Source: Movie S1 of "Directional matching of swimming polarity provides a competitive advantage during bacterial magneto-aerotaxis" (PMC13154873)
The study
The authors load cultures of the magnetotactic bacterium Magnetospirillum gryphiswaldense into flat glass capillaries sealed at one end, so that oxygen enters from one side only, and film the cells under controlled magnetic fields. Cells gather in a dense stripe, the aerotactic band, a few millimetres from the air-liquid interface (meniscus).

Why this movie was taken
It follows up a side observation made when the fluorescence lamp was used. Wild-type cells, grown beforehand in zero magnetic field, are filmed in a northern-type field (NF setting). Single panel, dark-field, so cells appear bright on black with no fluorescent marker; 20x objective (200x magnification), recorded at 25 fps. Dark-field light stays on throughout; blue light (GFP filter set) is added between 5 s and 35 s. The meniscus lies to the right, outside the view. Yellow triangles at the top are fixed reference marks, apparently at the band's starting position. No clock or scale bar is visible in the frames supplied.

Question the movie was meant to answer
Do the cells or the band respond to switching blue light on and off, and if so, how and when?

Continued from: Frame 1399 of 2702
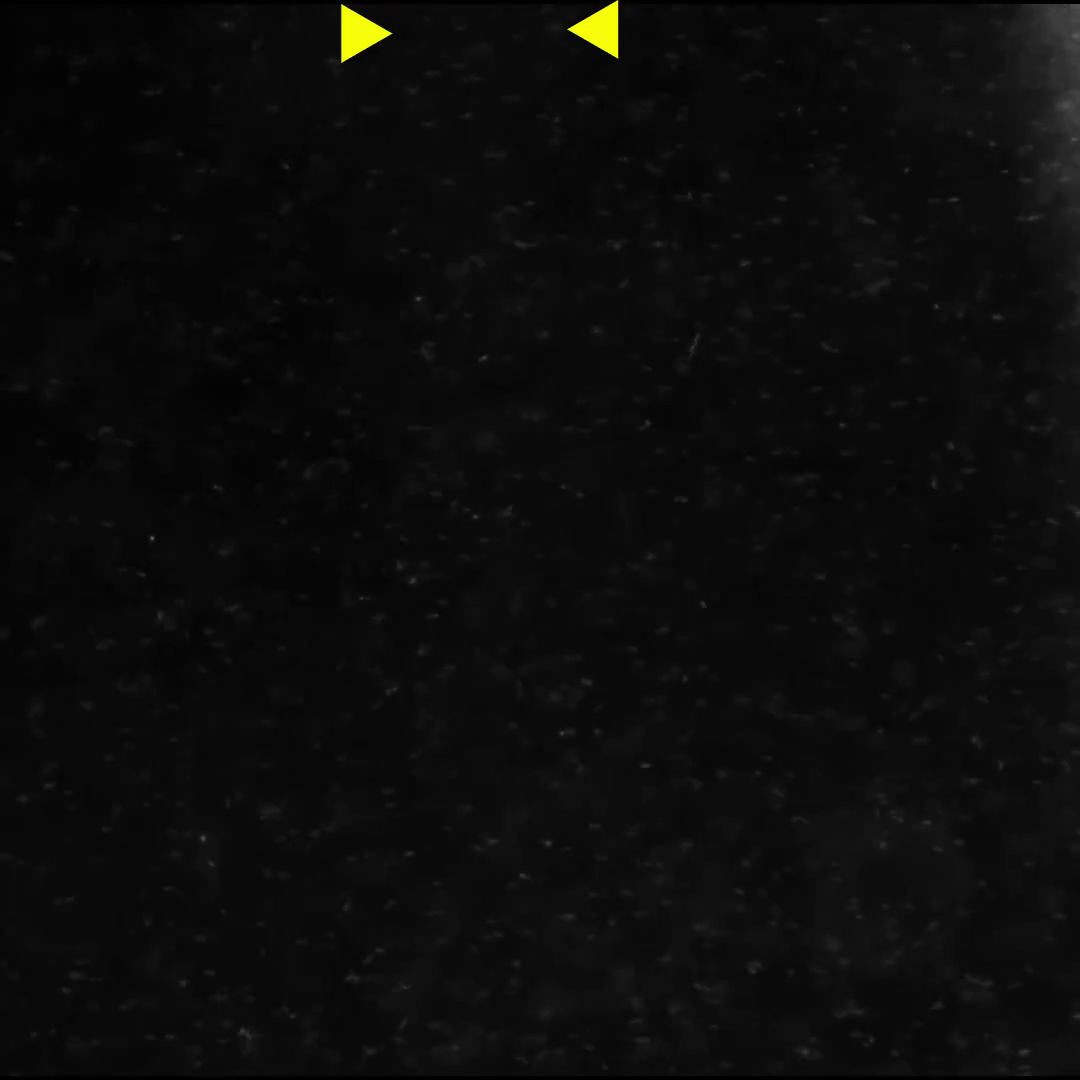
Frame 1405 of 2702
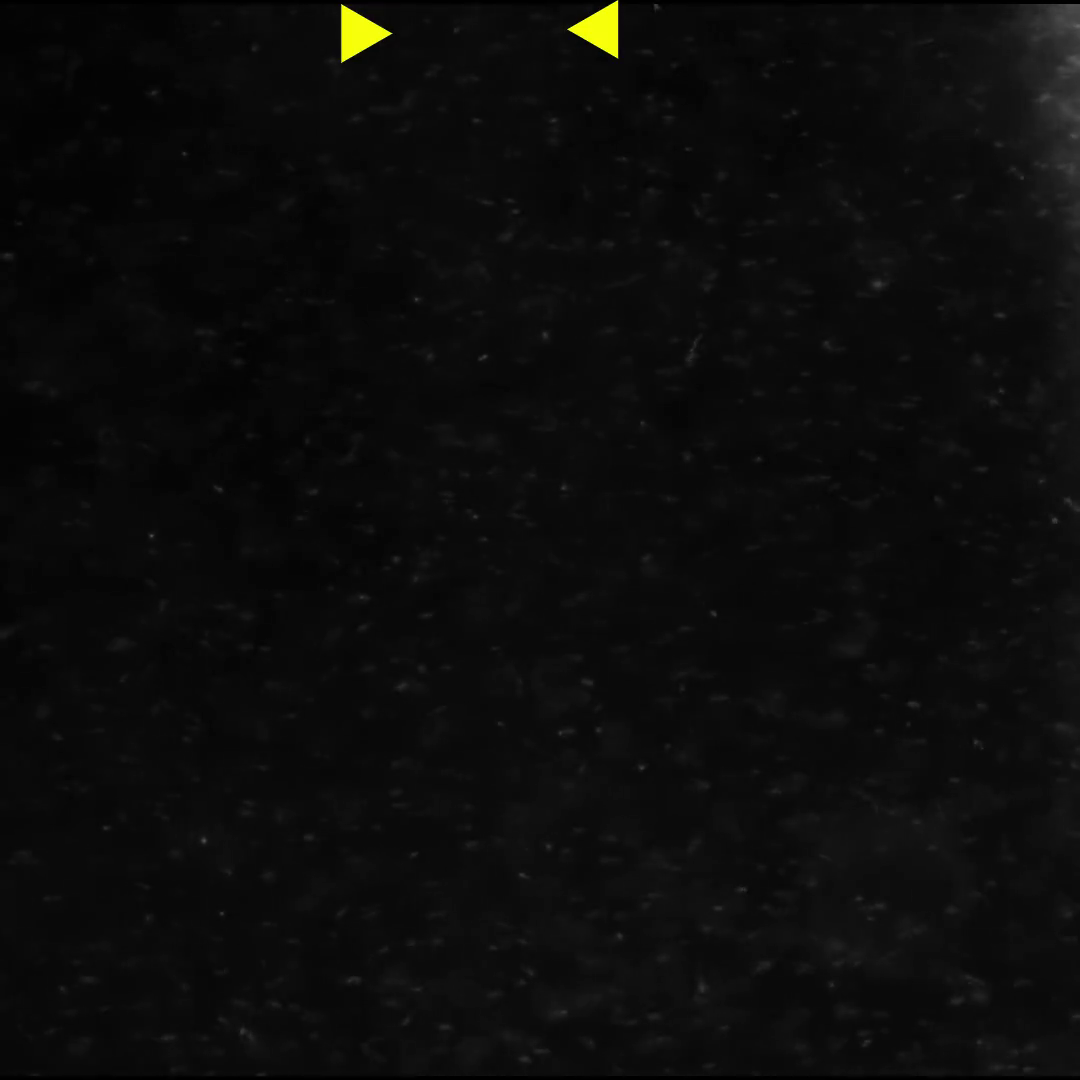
The returning band makes no measurable progress over this fifth of a second, as expected for its slow inward drift. Its oxygen-poor margin still reaches only the upper end of the meniscus side, so these frames show neither a stop nor a new preferred position.

About 12 seconds after switch-off, the scattered cells are still swimming. Most cannot be matched to their earlier positions, whereas a few, including some on the oxygen-poor side, keep their places. One long, thin cell between the marks and the band also stays put and lies obliquely, while most of its neighbours lie along the gradient. It is probably stuck to the glass, which would stop its magnetosome chain from turning it into line with the field. The moving cells still head mainly toward the meniscus, opposite to the band's own drift. So the band is not returning on a general outflow of cells from oxygen; its margin more likely marks where cells turn, and that turning point is moving inward to meet them.

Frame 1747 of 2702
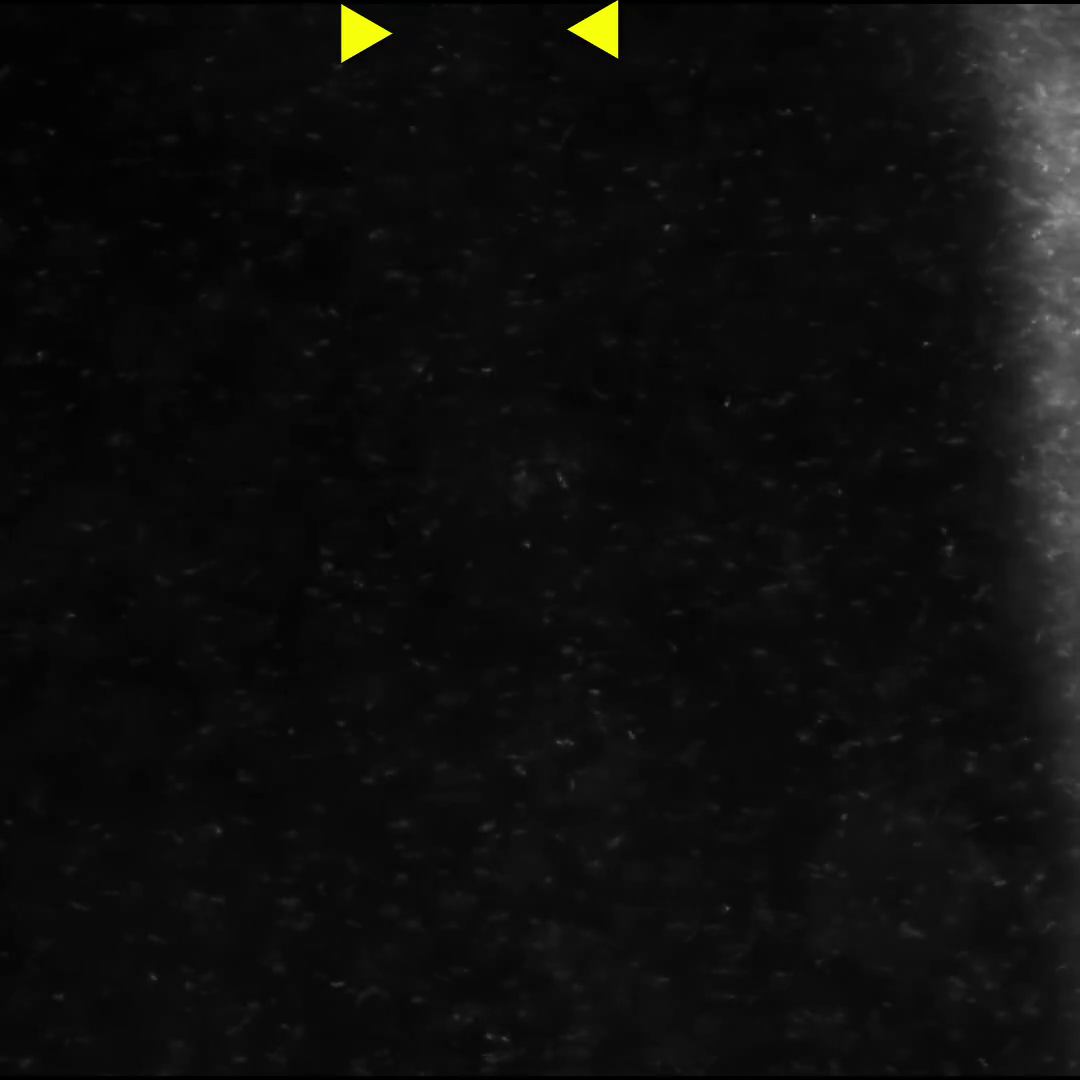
The band keeps drifting back toward its old oxygen level, more than 20 seconds after blue light went off, so recovery is real but much slower than the light-driven departure. Over about 11 seconds its oxygen-poor edge creeps inward by less than a cell length per second at the upper end, perhaps slowing late on, while the margin lengthens as lower parts enter. The band is still far from the marks.

The entering margin brightens steadily under unchanged dark-field light, so a denser part of the crowd is arriving. It stays fairly sharp, suggesting that cells again turn back efficiently where oxygen runs low. Probably respiration is slowly re-steepening the oxygen gradient, which would explain the gradual pace, though slow recovery of the cells' oxygen sensing fits too.

The oblique cell I called stuck shifted within two seconds and then disappeared, so it was not firmly attached; it may be weakly magnetic. The other scattered cells stay dispersed and mostly aligned.

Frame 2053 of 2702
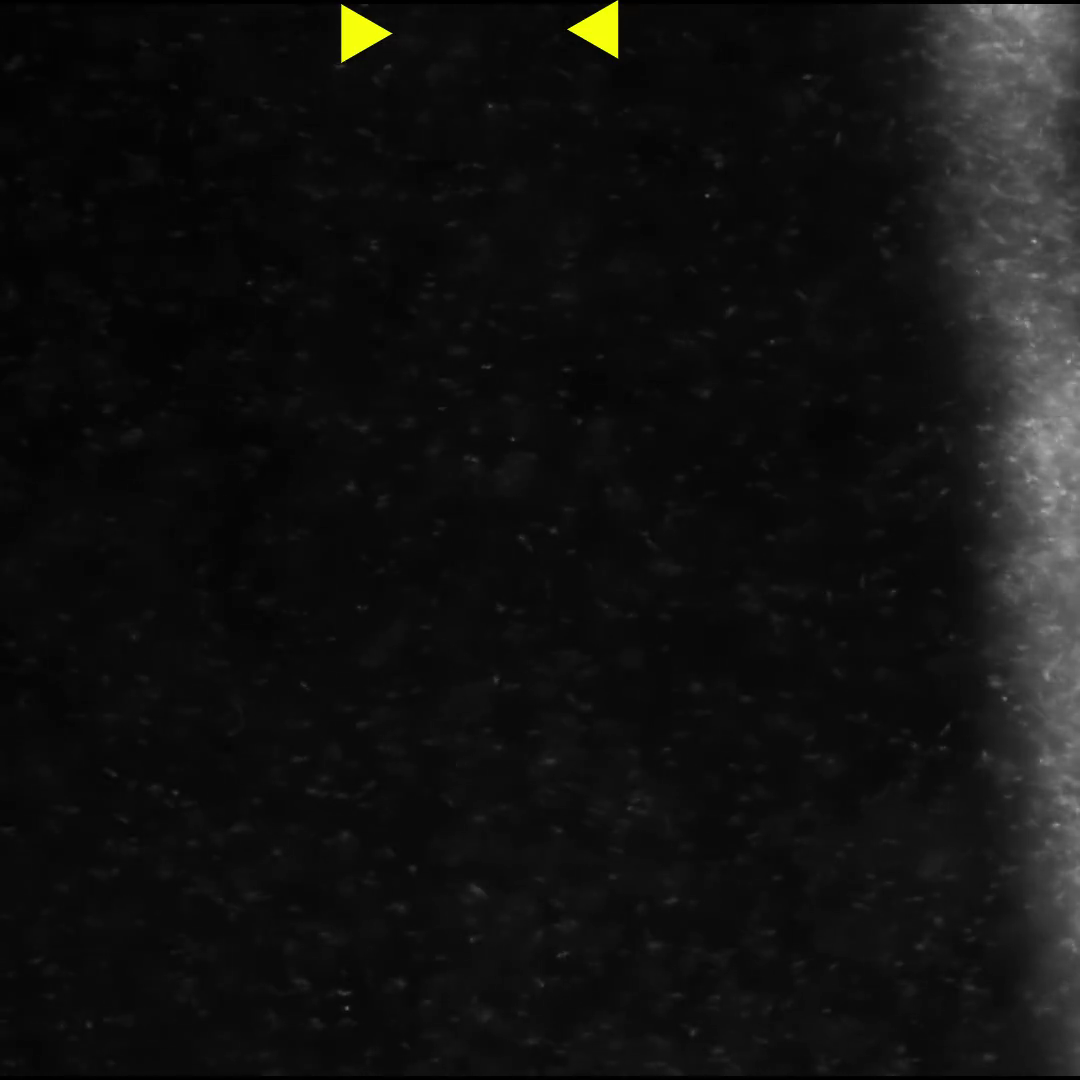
The cells are gathering again into a dense band that is still drifting slowly back from the meniscus, about 33 seconds after blue light went off. At the upper end its oxygen-poor edge moves inward by well under a cell length per second, while the middle gains less and the lower part now also enters view. Meanwhile a dense patch slides along the band toward its lower end at about two to three cell lengths per second, much as patches did before the light. Behind the upper margin the crowd darkens again near the edge of view, so its oxygen-side edge is probably entering. There the band is probably no wider than the gap between the marks.

A narrow band with two edges would suggest that cells again turn back at both too little and too much oxygen. The remaining displacement therefore probably reflects a slowly recovering oxygen gradient, although a turning point still resetting within the cells would look similar. Uneven progress may reflect the passing patch or local differences in respiration. At this pace, full return would take over a minute more. The scattered cells still form no second band.

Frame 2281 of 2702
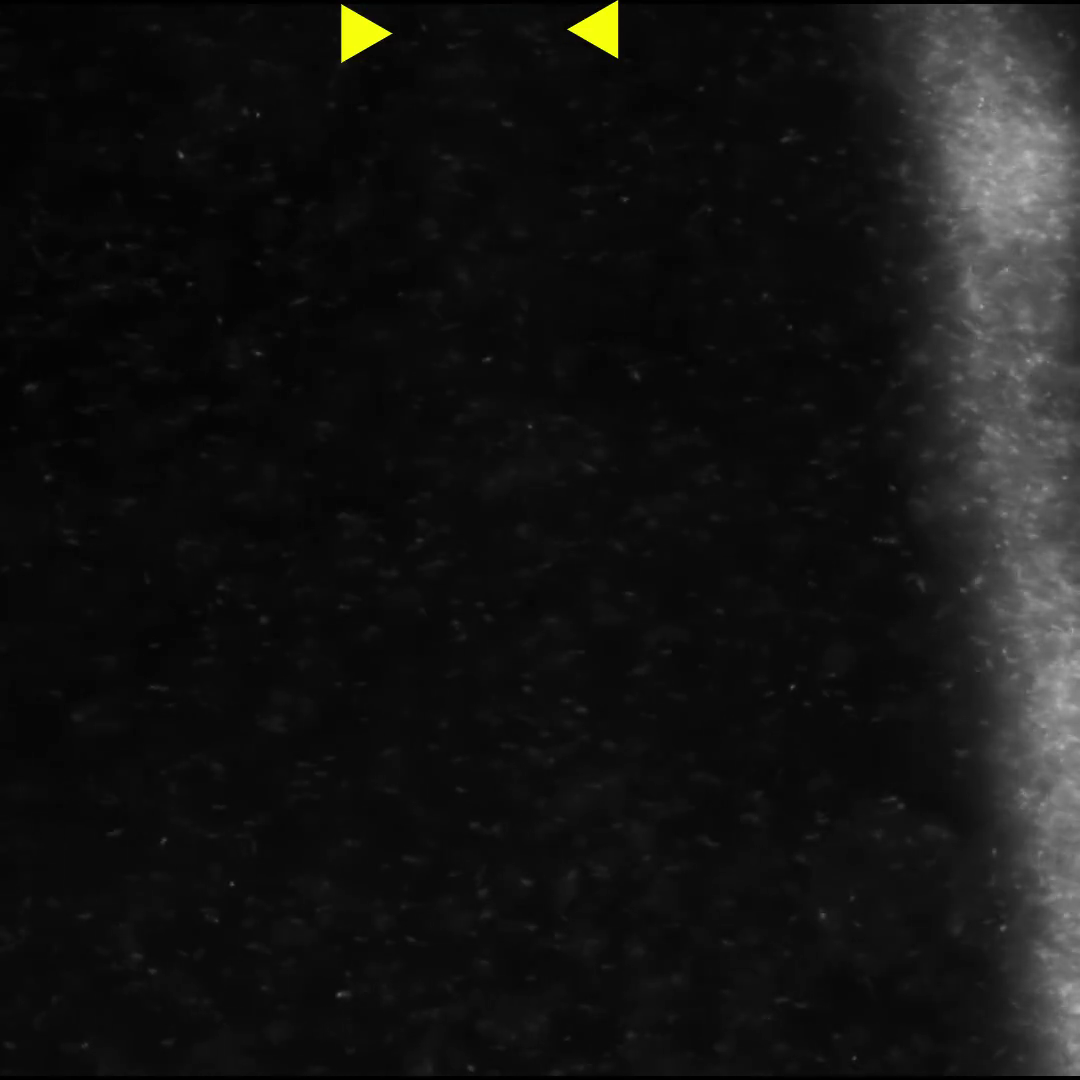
The band is still drifting back from the meniscus about 41 seconds after blue light went off, while dense patches keep travelling along its length. Over about 7.6 seconds the oxygen-poor edge creeps inward by at most about half a cell length per second and remains far from its original position. Progress is uneven: near the upper end an early gain stalls before resuming, whereas the middle gains steadily. The oxygen-side edge is only just coming into view at the upper end, so width can barely be judged.

The dense patches travel toward the lower end at two to three cell lengths per second, clearly faster than the band moves inward. The cells in focus inside the band do not go with them: on average they shift slightly the other way. A density wave, with cells crowding and thinning in turn, therefore fits better than flow carrying the patch, although circulation at another depth is not excluded. Travelling patches could also make the edge uneven, which weakens my suggestion about local respiration. The scattered cells show no regrouping, and incomplete recovery still fits either a slowly rebuilding oxygen gradient or slow resetting of the cells' response.

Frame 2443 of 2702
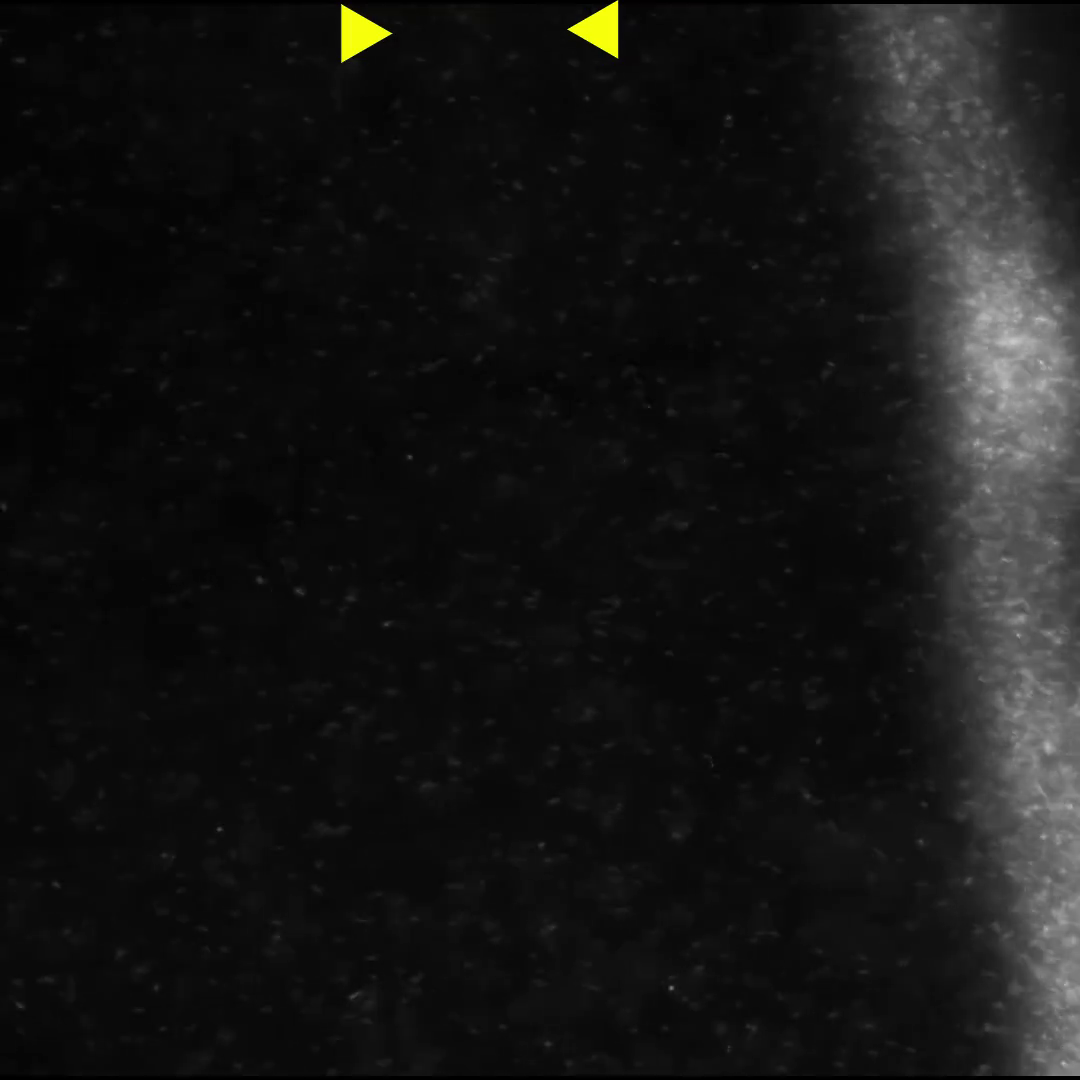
The band keeps its compact form and continues to edge inward about 46 seconds after blue light went off, while its densest patch slides steadily toward the lower end. The patch moves at about two to three cell lengths per second, staying fairly compact and hardly moving inward. The band is tilted, so if its whole shape slid with the patch, its edges would seem to creep inward at any fixed level. That is unlikely to be the whole explanation: similar patches slid along the tilted band before the light without a uniform inward shift.

Near the upper end the oxygen-side edge now stands clear in view and has come inward at least as far as the oxygen-poor edge, so the band is not broadening. Cells probably still reverse at both oxygen limits. Within the patch the cells show almost no lengthwise drift, so it is probably a collective density wave rather than a clump carried by flow. The scattered cells show no regrouping and no lengthwise drift, and the original position is still far off.

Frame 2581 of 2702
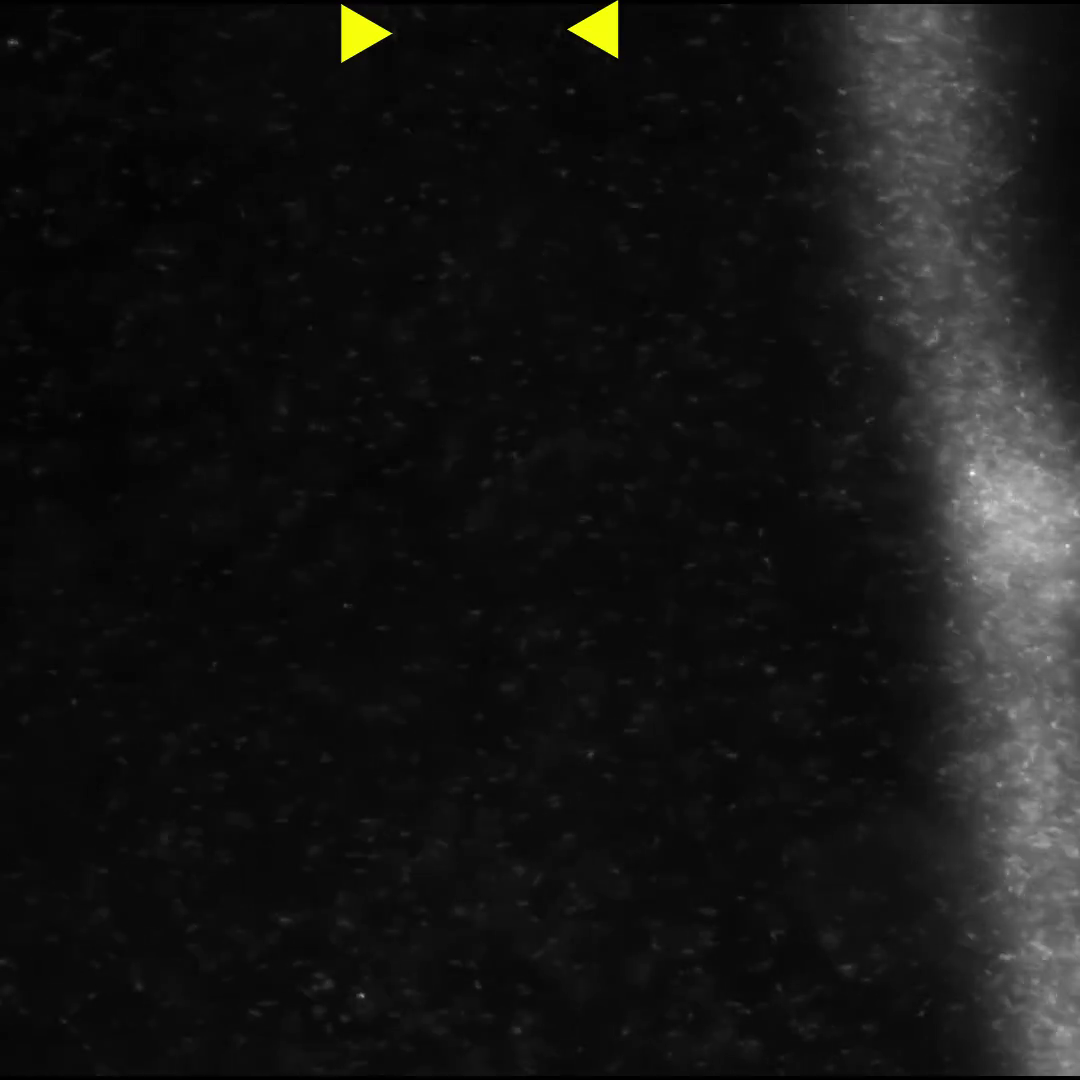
The dense crowd keeps sliding lengthwise along the band about 51 seconds after blue light went off, while the upper end continues its slow return toward the old oxygen level. The patch moves toward the lower end at a fairly steady two to three cell lengths per second with almost no inward shift, and a bend in the band travels with it, most clearly on the oxygen-side edge. Simple flow would carry cells, patch and bend together, but the cells in focus do not move with the patch and the scattered cells show no lengthwise drift. Densely packed, respiring cells may instead locally draw down oxygen and push the preferred level toward the meniscus, so that idea deserves more weight than I gave it.

At the upper end both edges come inward by a similar, small amount, under half a cell length per second, so the band keeps its width, consistent with cells still reversing at both oxygen limits. Where the bend passes, the edges shift inward faster, and that part of the movement belongs to the travelling bend rather than to recovery. The band remains far from where it began.

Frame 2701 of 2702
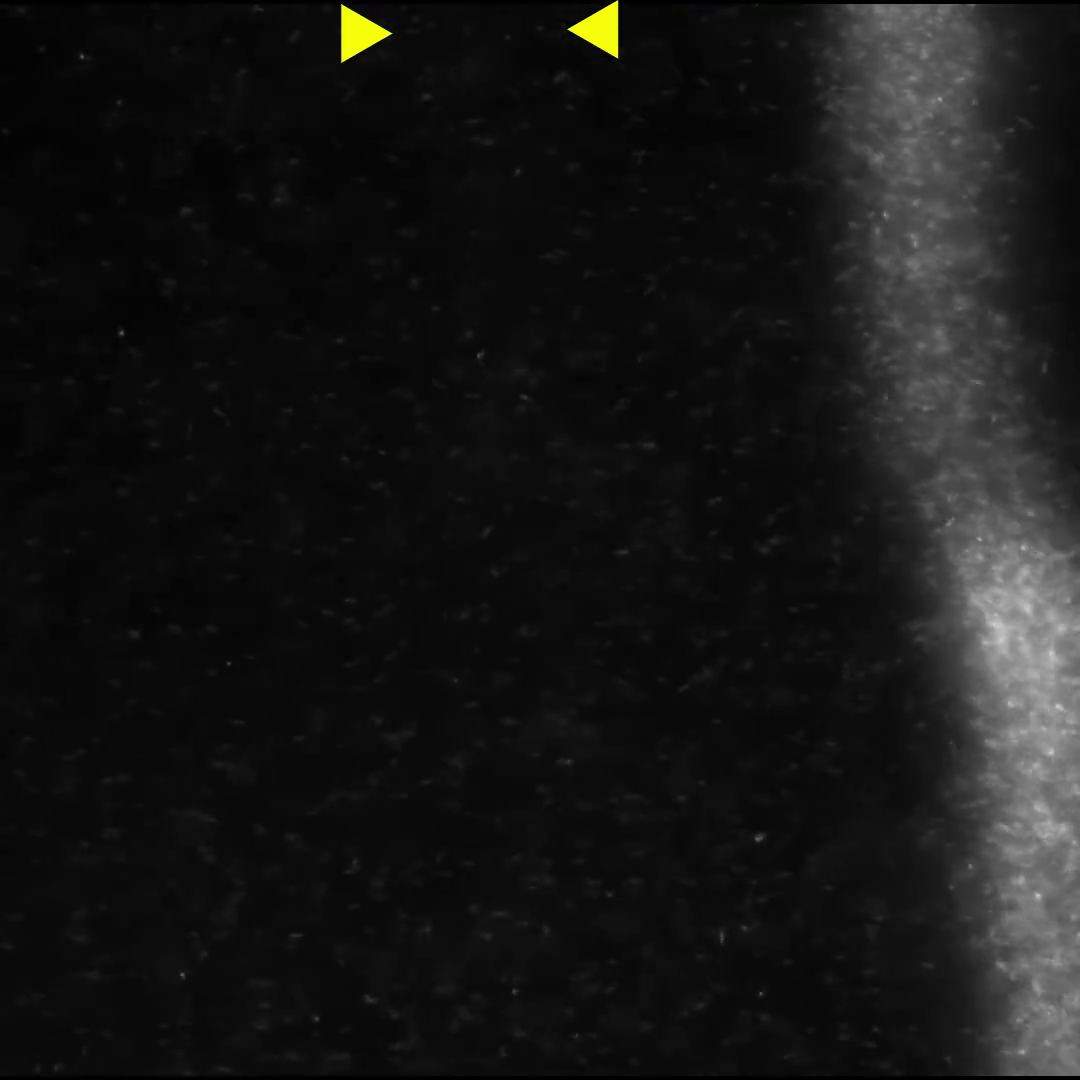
The band ends the movie only partly recovered, about 55 seconds after blue light went off. Its dense crowd is still sliding lengthwise while the upper end barely returns toward the old oxygen level. Over about four seconds the patch moves as fast as before, and the bend keeps pace with it. The middle's inward shift therefore comes largely from the bend passing. The patch also looks less compact and longer. Because the cells in focus do not travel with it, this probably means that a density wave is spreading out, or that local oxygen drawdown is weakening, rather than that a clump carried by flow is mixing.

At the upper end the oxygen-poor edge creeps slightly inward while the oxygen-side edge almost holds. The band there still lies more than two band widths toward the meniscus from where it began.

Overall, the cells show a fast, sustained shift toward the meniscus under blue light, then slow, incomplete recovery. A lasting loss of motility is unlikely, but this movie cannot separate altered oxygen sensing from a shifted gradient.

